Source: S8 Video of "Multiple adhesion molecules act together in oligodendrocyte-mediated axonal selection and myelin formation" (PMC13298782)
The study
Oligodendrocytes extend processes that contact axons and can wrap them in myelin sheaths. The authors knock out, in combinations, the adhesion molecules Cadm4 and Mag (located along the internode, the stretch under the sheath) and Cntn1b (at the paranodes, the sheath edges), and examine oligodendrocytes and myelin in the larval spinal cord.

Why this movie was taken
It is one of a set following single oligodendrocytes in wild type and mutants. This one is a living, anaesthetised cadm4−/− mag−/− double-knockout larva, mounted on its side, at 2.5–3.5 days post fertilization. Oligodendrocyte-lineage cells are sparsely labelled with myrf:EGFP-CAAX, a membrane-targeted EGFP that outlines cell body, processes and sheaths. Single greyscale panel, brighter meaning more EGFP; confocal z-stacks (0.5 µm steps), with time-lapse images shown as maximum projections. One frame every 15 min for 13 h, clock printed in hours; scale bar 10 µm. By the paper's convention, dorsal is up and anterior left.

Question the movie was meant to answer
How do a labelled oligodendrocyte and its processes and sheaths behave over 13 h when Cadm4 and Mag are both missing?

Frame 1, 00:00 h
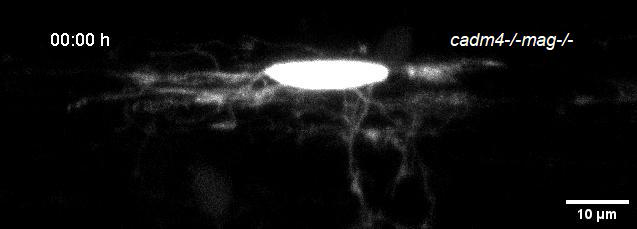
An oligodendrocyte in the larval spinal cord is extending membrane into an axon tract; the axons themselves are unlabelled. In normal development, a newly differentiating cell sends out many exploratory processes, withdraws most of them, and stabilises some on axons, where they spread lengthwise and wrap to form sheaths. Earlier live imaging in zebrafish found that each cell starts most of its sheaths within a window of a few hours, so 13 h could capture exploration, sheath initiation and early growth or retraction. Cadm4, which binds axonal Cadm partners, and Mag, which recognises axonal glycans, normally help hold the internodal membrane to the axon. With both missing, the movie asks whether contacts still form, stay on course and mature, perhaps through other adhesion molecules such as Cntn1b.

The mutant cell has already switched on the myrf reporter and is well branched. Its soma, about 20 µm long, lies along the body axis, with longitudinal processes reaching roughly 30 µm anteriorly and shorter ones posteriorly, probably following axons. Finer branches descend ventrally and fork. So neither process outgrowth nor alignment requires Cadm4 and Mag in this cell. Some thicker longitudinal stretches could be nascent sheaths, but one frame cannot separate wrapping from process bundles overlapping in projection.

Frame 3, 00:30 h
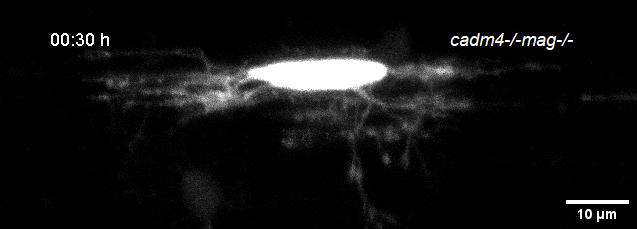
The double-mutant cell is still exploring, extending some processes while withdrawing others within half an hour. A fine dorsal branch on the anterior side becomes traceable along the body axis for nearly twice its earlier length, and a thin posterior process reaches several micrometres further. Meanwhile, the longest anterior tip shortens, a small foot-like side branch below that bundle is gone, and the posterior ventral branches retract, two ending in short, beaded tips. The main ventral process persists.

This turnover resembles sampling by wild-type oligodendrocytes, in which actin-driven extension competes with withdrawal wherever contact is not stabilised. Losing Cadm4 and Mag therefore does not freeze process motility here, but these few losses cannot show that contacts are unusually unstable. No sheath can yet be identified with confidence.

The soma's anterior end moves about 2.5 µm in the first 15 min, then stops, while its posterior end stays in place. A faint anterior neighbour shifts about 2 µm the same way, but one behind the soma does not. Local tissue stretching is therefore likelier than migration of the labelled cell, although the soma may also lengthen slightly.

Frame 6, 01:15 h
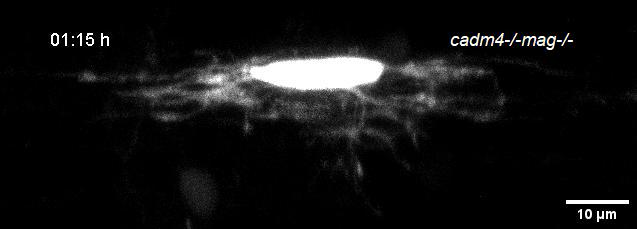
The double-mutant oligodendrocyte is still sampling its surroundings, and processes that looked established are now being lost. The fine dorsal anterior branch that had just lengthened along the body axis shortens step by step, and by 01:15 only a faint remnant is left. The main ventral process loses its terminal fork by 01:00 and then dims, probably because membrane is withdrawing from it, although a shift in depth could contribute. The two beaded ventral tips also disappear.

New exploration offsets these losses. A short ventral twig with a foot-like tip appears near the soma's anterior end at 00:45 and is still there 30 min later. Curved ventral branches form posteriorly, and the posterior longitudinal processes reach several micrometres further, with a thin transverse strand spanning their ends at 01:15.

Alignment along the tract therefore does not guarantee that a process will be kept. Wild-type cells also discard many processes, so this is not yet evidence of weak adhesion. No sheath is clearly identifiable.

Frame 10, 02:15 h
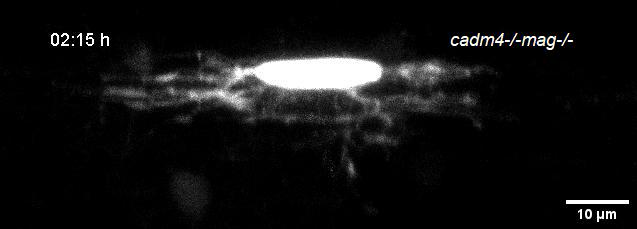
The double-mutant oligodendrocyte makes one last long reach along the tract, then consolidates its anterior arbor. At 01:30 two hair-thin anterior processes run at least 12 µm beyond the previous tips, to the edge of the view. One is withdrawn by 01:45 and the other by 02:00, a retreat of about 15 µm within 15 min. Alignment with axons alone does not hold such processes.

What was a diffuse mesh at 01:15 resolves from 01:45 into separate, roughly parallel strands along the body axis, fed by a clear branch point just anterior to the soma by 02:00. Membrane is probably being withdrawn from the side branches between axons and kept on those following them. Beneath the soma, a ventral longitudinal strand also becomes more continuous by 02:15.

Elsewhere, the foot-like ventral twig is lost by 01:30, a dorsal anterior branch builds a loop by 02:00 that largely breaks up within 15 min, and the posterior transverse strand disappears by 02:00. The curved posteroventral branches draw into a compact tangle, while the main ventral process remains.

Longitudinal association with the tract can persist for at least half an hour without Cadm4 and Mag. The strands could be nascent sheaths, but wrapping is not resolved.

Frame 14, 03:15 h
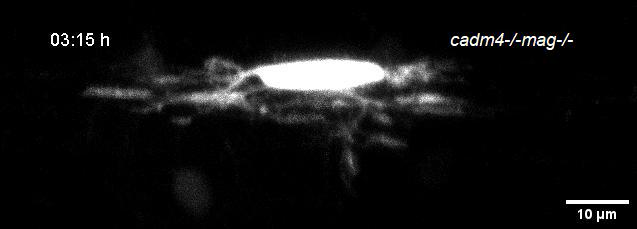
The double-mutant oligodendrocyte now seems to be moving from sampling axons to spreading along selected ones. Its most anterior strand becomes an even, sharp-edged segment about 10 µm long. The tip advances roughly 3 µm, mostly by 02:45, then only slightly. Behind the soma, diffuse membrane resolves by 03:00 into two parallel longitudinal strands, the dorsal one brightening. These are probably nascent sheaths, formed as membrane is added to contacts along axons, although wrapping cannot be resolved here. If so, initiation does not strictly require Cadm4 and Mag, and other adhesion molecules may suffice.

Selection continues around them. The posterior process level with the soma loses much of its far end and gathers into a thicker clump nearby, while a short anteroventral segment visible from 02:30 shrinks by 03:15. The posteroventral tangle separates into short pieces, one lengthening slightly along the body axis. The dorsal anterior loop, which had seemed to break up, re-forms by 02:30 and persists, so that loss was not lasting.

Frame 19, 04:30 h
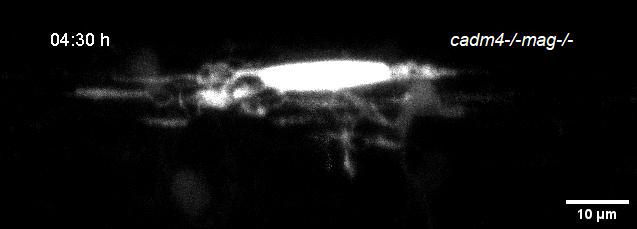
The double-mutant oligodendrocyte is keeping some longitudinal contacts while dismantling others. Its anterior strand persists at about 11 µm, with little further tip advance. The anteroventral segment, which had been shrinking, recovers from about 3 to 6–7 µm, and from 04:00 a thin transverse process appears to feed it. This is probably membrane spreading along an axon from a surviving contact, and strengthens the case for a nascent sheath, though wrapping is still unresolved.

Elsewhere, longitudinal stretches prove temporary. A strand beneath the soma brightens until 03:45, then fades. Behind the soma, the ventral member of the posterior pair keeps its far end in place, whereas the dorsal one becomes hard to follow because a faint, broad body slides across it. That body appears at the soma's posterior end at 03:45 and moves ventrally over the pair by 04:30, with a thin process already reaching ventrally ahead of it, so it is probably another cell passing through. The posterior process level with the soma re-extends.

Just anterior to the soma, the bundle condenses into bright clumps and loops, probably membrane from shortening branches or newly delivered membrane. Whether losing Cadm4 and Mag causes this is unclear from this cell alone.

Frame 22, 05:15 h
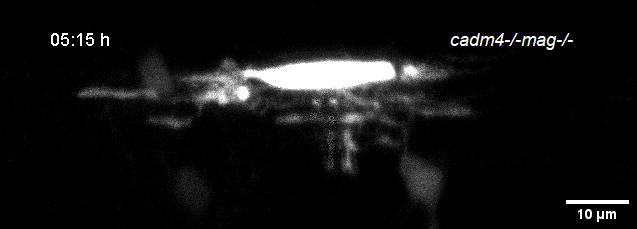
The double-mutant oligodendrocyte keeps its best-aligned contacts while still pulling in exploratory membrane. Its anterior strand holds at about 12 µm and the anteroventral segment at 6–7 µm, so both have now lasted long enough to be credible nascent sheaths. Beneath the soma, two short longitudinal segments sharpen by 05:15, one beside the main ventral process, whereas the oblique branch and the posteroventral piece fade. Anteriorly, the loops collapse by 04:45, and a round body about 2 µm across stands out by 05:15, probably withdrawn membrane.

The faint overlapping body is another cell, and it moves away. Its soma drops about 14 µm ventrally, mostly between 04:45 and 05:00, along a thin process already in place, and leaves a trailing process behind. This is probably migration of a weakly labelled lineage cell.

With that cell gone, the ventral member of the posterior pair is clear at about 8 µm and remains a candidate sheath. These contacts persist without Cadm4 and Mag, but wrapping remains unresolved.

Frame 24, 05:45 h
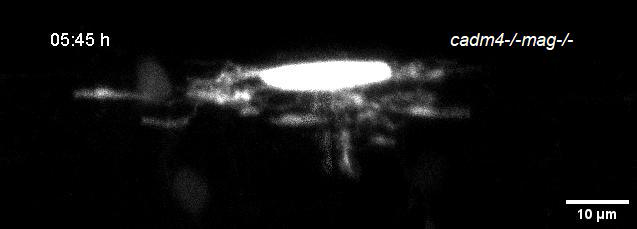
The double-mutant oligodendrocyte keeps enlarging some axon-aligned contacts while others fail within minutes. The anterior segment beneath the soma lengthens from about 4–5 to 7 µm by 05:30 and holds, and the posterior ventral strand brightens at its soma-facing end and becomes traceable for nearly 10 µm. Both probably gain membrane along an axon, as nascent sheaths would. The anterior strand and anteroventral segment persist with little growth.

By contrast, the short segment beside the main ventral process dims by 05:30 and is lost by 05:45. The oblique branch brightens and fades again, but the posteroventral piece recovers to about 4–5 µm, so its earlier fading was not a loss. The round anterior body and a bright swelling just behind the soma disperse by 05:30, suggesting transient membrane accumulations.

The migrating neighbour's soma is gone by 05:30, leaving only faint traces ventrally; it has probably continued ventrally, although movement in depth is possible. Without Cadm4 and Mag, contacts can still expand selectively; wrapping remains unresolved.

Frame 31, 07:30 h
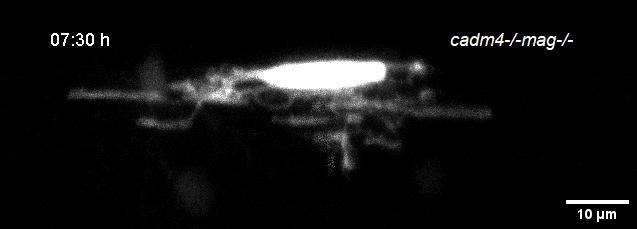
The double-mutant oligodendrocyte is building up its axon-aligned contacts and clearing membrane from around them. The posterior ventral strand advances about 3.5 µm, mostly by 07:00. Its bright soma-facing thickening evens out, and the hazy membrane dorsal to it disappears after 06:30, leaving a smooth segment about 13 µm long. The anterior strand also evens out and gains roughly 1 µm between 06:30 and 07:00. The anteroventral segment grows slightly, to about 8 µm, and its thin feeding process is now distinct. Even calibre, a discrete end and sustained growth make these the strongest nascent-sheath candidates, although wraps remain unresolved.

The posterior process level with the soma still sends out a fine tip at 06:30, but by 07:00 it has collapsed into beads, and by 07:30 one is left on a faint stalk. This looks like retraction of an unstabilised process. A speckled longitudinal patch beside the main ventral process by 07:00 could be a new branch, but fine detail there appears twice, about 2.7 µm apart, so it is doubtful.

Without Cadm4 and Mag, this cell can therefore still sort contacts and elongate some; whether it does so at a normal rate is unknown.

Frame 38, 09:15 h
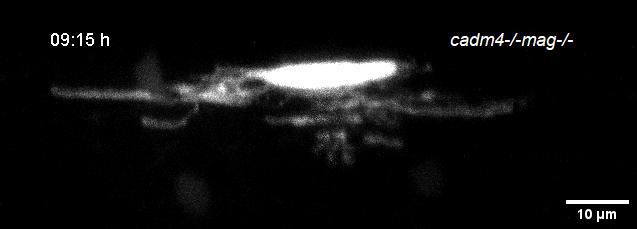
The double-mutant oligodendrocyte is now extending its two best-established contacts in opposite directions while older exploratory membrane fades. The anterior strand holds its position until 08:00, then advances about 2.5 µm in steps by 09:00. The posterior ventral strand adds roughly 3.5 µm, starting with a jump by 08:00, and a faint patch just beyond its tip by 09:15 may be a new leading extension. Both keep an even calibre as they lengthen, as expected of nascent sheaths spreading along axons.

Growth is uneven between contacts. The anterior segment beneath the soma gains about 1 µm and the posteroventral piece holds, but the anteroventral segment stalls and shortens slightly. The main ventral process, present since the start, loses roughly a third of its signal from 07:30 to 09:15, probably through membrane withdrawal; its split into two faint parallel lines is likely image doubling, not branching. The posterior bead gives way to a fine beaded process at 08:00 that is mostly lost by 08:30.

Sustained elongation therefore does not require Cadm4 and Mag in this cell; wrapping remains unresolved.

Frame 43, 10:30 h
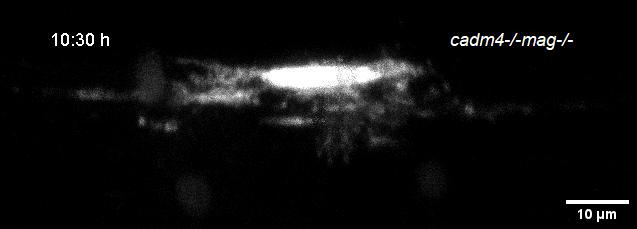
The double-mutant oligodendrocyte abruptly switches from building to breaking up, and probably begins to degenerate. Both main strands are still lengthening at 09:30, and by 09:45 their tips have gained about another 1 µm since 09:15, even as the anterior strand becomes patchy. By 10:00 its distal part separates, leaving beads at and beyond the former tip. The posterior strand also turns beaded and dim, with faint traces extending past its old end by 10:30. These may be thinned or displaced membrane, so I would not call them growth.

The change is cell-wide. The soma dims unevenly from its posterior end while diffuse membrane spreads around both ends. The anteroventral segment loses its feeding process by 10:15 and breaks into beads, the posteroventral piece shrinks, and only the anterior segment beneath the soma keeps much of its form. Faint neighbouring bodies barely change and the new beads are sharp, arguing against a focus or illumination loss.

Growth until minutes before a simultaneous collapse fits failing cell health better than gradual detachment of individual sheaths. Reversible stress, phototoxicity and a mutant effect all remain possible; one cell cannot separate them.

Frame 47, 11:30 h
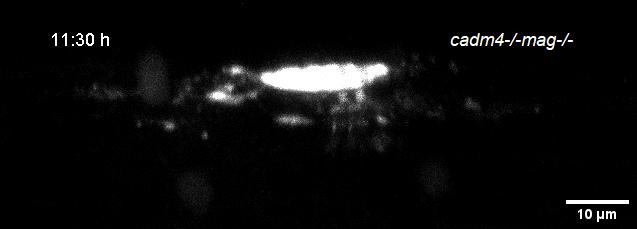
The double-mutant oligodendrocyte continues to lose its arbor while its soma stays in one piece. By 10:45 the diffuse membrane anterior to the soma has drawn into bright beads and short loops, which persist to 11:30. The haze posterior to the soma has mostly gone by 11:00. The posterior strand is now a faint row of beads, and the anterior and anteroventral segments are reduced to dim specks. Even the anterior segment beneath the soma, the best preserved, shortens from about 7–8 to 6 µm. Cytoskeletal breakdown with membrane pearling is a likely cause, though neither is labelled.

The soma looks pinched near its posterior end at 10:45, and the gap narrows by 11:00. Paired spots about 2.8 µm apart in the same strip show that the image is doubled there, so the pinch may be partly optical. The soma remains about 20 µm long and its posterior end partly rebrightens, but much of it saturates the display, which would hide a slow loss. It has not rounded up or fragmented, so death is not shown. Still, none of the nascent-sheath candidates has recovered, making brief reversible stress less likely. Phototoxicity and a mutant effect remain indistinguishable.

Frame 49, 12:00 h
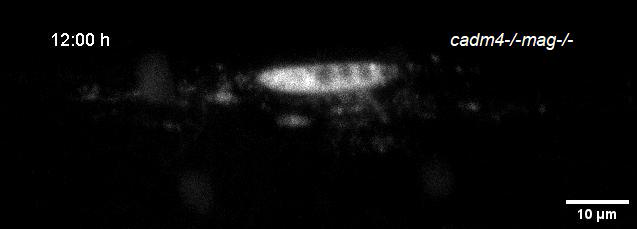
The double-mutant oligodendrocyte shows no recovery of its arbor, and its soma, saturated until 11:45, loses much of its EGFP signal by 12:00 while staying about 20 µm long. It neither shrinks, rounds up nor fragments. Leakage or loss of labelled membrane, or acidification quenching EGFP, would fit a dying cell. Poorer focus is an unlikely cause: beads along the former posterior strand stay as sharp and nearly as bright, and neighbouring cells do not dim. The loss is concentrated in the soma and the membrane nearest it. Because the soma was saturated before, its decline may have begun earlier.

The arbor also fades before this: one anteroventral bead is gone by 11:45 and its neighbour dims, whereas the bright anterior clump fades mainly by 12:00. The segment beneath the soma persists, now about 5 µm and blurred; a faint line still marks the anterior strand's course. Dark bands across the posterior half of the soma lie where the image is doubled, so they are probably optical shadows, not gaps in the cell.

Degeneration is likely, but death is unproven.

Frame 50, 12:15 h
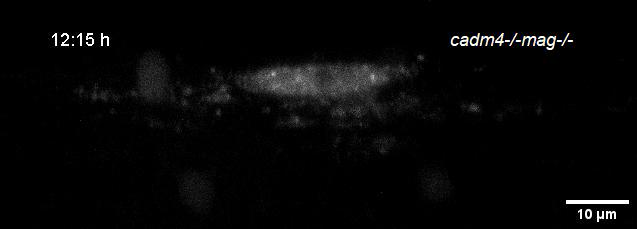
The double-mutant oligodendrocyte loses more than half of its remaining soma EGFP signal within 15 min, consistent with a cell that is dying or already lysed, though not proof of it. The soma fades to a dim, grainy spindle with soft edges, slightly longer at its anterior end and dotted with a few small puncta. The segment beneath it, the last well-preserved nascent-sheath candidate, shrinks to a faint patch, and the anterior clump breaks into specks. Rupture, with labelled membrane or its EGFP dispersing, or EGFP quenching would fit.

The posterior beads and some small specks stay distinct, and the neighbouring bodies hold their brightness, so neither a uniform loss of light nor a general shift of focus explains the change. The darkest band across the soma is still in the same place although everything around it has dimmed, which fits an overlying optical shadow better than a structure inside the cell. There is no sign of shrinkage or fragmentation into apoptotic bodies, and no contact recovers; whether losing Cadm4 and Mag contributed remains untestable here.

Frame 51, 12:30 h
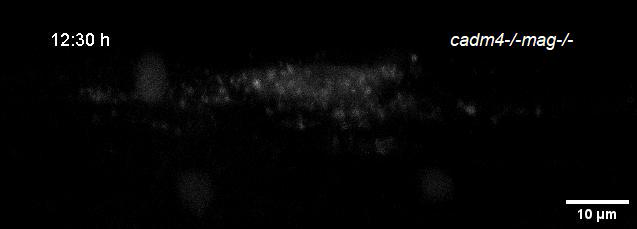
The double-mutant oligodendrocyte's cell body now appears to be breaking up, which makes death the most likely reading. The smooth, dim spindle of 12:15 loses more than half of its even EGFP glow and becomes a ragged field of small puncta, still about as long as before, while specks around its anterior end blur the boundary between soma and former arbor. Membrane is probably vesiculating in place while diffuse label escapes or is quenched. The soma has not visibly condensed first, so this looks more like lysis than classical apoptosis, although no death marker is present.

The puncta within and below the soma are sharp, and the posterior beads and neighbouring bodies stay put at similar brightness, so the loss belongs to this cell and not to the focus. Some puncta may simply have been unmasked as the glow faded.

The contacts beneath the soma remain only as specks. Loss of processes to debris, followed by loss of the cell body's signal, is also the order seen when oligodendrocyte-lineage cells die in axon-depleted zebrafish spinal cord (PMC5055324). Why this cell fails, whether through phototoxicity, the mutations or chance, cannot be told from it alone.

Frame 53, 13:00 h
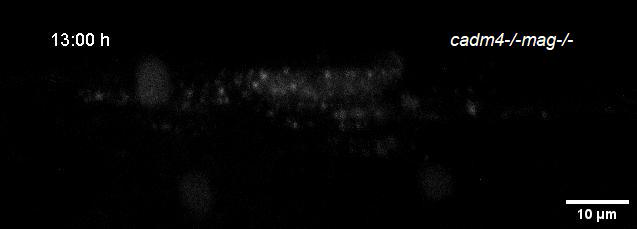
The double-mutant oligodendrocyte now looks like a static remnant, with no regrowth by the end of the 13 h. Its fading slows, and its soma still occupies a spindle of about 20 µm filled with puncta, while the rows of specks beneath it and along the former anterior and posterior contacts mostly hold their positions. Vesiculated membrane is probably trapped between axons and neighbouring cells. A brighter punctum at the ventral soma margin at 12:45 has faded by 13:00, and a speck beside the posterior end is lost, so the debris is not completely immobile. Bulk clearance is not visible, and phagocytes are unlabelled.

Overall, without Cadm4 and Mag this cell explored, retained axon-aligned contacts and elongated several for hours before its abrupt, cell-wide collapse from about 09:45. That argues against an absolute requirement for either molecule in early contact and extension, but wrapping was never resolved. A companion wild-type cell and another cell of this double-mutant genotype kept their somata and sheaths through 13 h of imaging, so neither the imaging nor the genotype kills every cell. Assigning this failure to the mutations would need counts over many cells.

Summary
Oligodendrocytes extend membrane along many axons, withdraw most contacts, and stabilise a few that lengthen into sheaths. This double-mutant cell starts well branched (00:00), with longitudinal processes and forked ventral branches. It explores and prunes vigorously for about 3 h, including hair-thin anterior processes that run more than 12 µm ahead at 01:30 and are withdrawn by 02:00. It then keeps several axon-aligned contacts, including an anterior strand about 10 µm long at 03:15.

Between 05:15 and 09:45 the anterior strand's tip advances about 5 µm and the posterior strand's about 8 µm, both with even calibre until 09:30, while the ventral process dims and stray membrane disappears. These are probably nascent sheaths, but wraps are not resolved.

From 09:45 the arbor abruptly becomes patchy and beaded across the whole cell. The soma stays bright until 11:45, then loses most of its EGFP by 12:15. A spindle of puncta remains from 12:30 to 13:00, with no recovery. Neighbouring cells hold steady and beads stay sharp, so the loss belongs to this cell. Lytic-looking death is the likeliest reading.

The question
The movie answers the question partly. Without Cadm4 and Mag, this cell still explores, selects axon-aligned contacts and extends some for hours (03:15, 07:30 and 09:15), so neither molecule is absolutely required for those steps. Other adhesion molecules, such as Cntn1b, might suffice. The cell then loses every sheath candidate together (09:45–11:30), and its soma probably breaks up (12:00–13:00). It therefore clearly shows late, cell-wide failure, with death likely but unmarked.

Companion movies help a little. A wild-type cell keeps even sheaths to 13:00, and another cadm4−/− mag−/− cell keeps its soma and several sheaths, so neither imaging nor genotype alone dooms a cell. A triple-mutant cell that also lacks Cntn1b loses its sheaths and then breaks into bright fragments. One cell per movie cannot show whether growth or retraction rates are abnormal, or whether the mutations raise the death rate; that needs counts over many cells of each genotype.

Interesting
1. The arbor fails about 2 h before the soma visibly loses its signal. Processes may depend on energy, calcium control or cytoskeleton that fails first, or lost axonal contact may remove survival support; oligodendrocyte-lineage cells die more often where target axons are missing (PMC5055324). The order is likely, but the soma saturates the display, so an earlier slow decline could be hidden. Calcium and death reporters, unsaturated imaging, multiple genotypes and varied laser doses would test this.

2. A faint neighbouring cell's soma drops about 14 µm ventrally, mostly between 04:45 and 05:00, along a process visible since 03:45. This could be precursor migration by rapid nuclear translocation. The movement is clear; the identity is a guess. Precursor and nuclear markers, imaged every minute, would test it.

3. Specks along former contacts largely hold position until 13:00. Axons or neighbouring cells may trap the membrane before clearance. Retention is clear over this short period, but trapping is speculative. Co-labelling axons and microglia during longer imaging would show what holds and removes it.

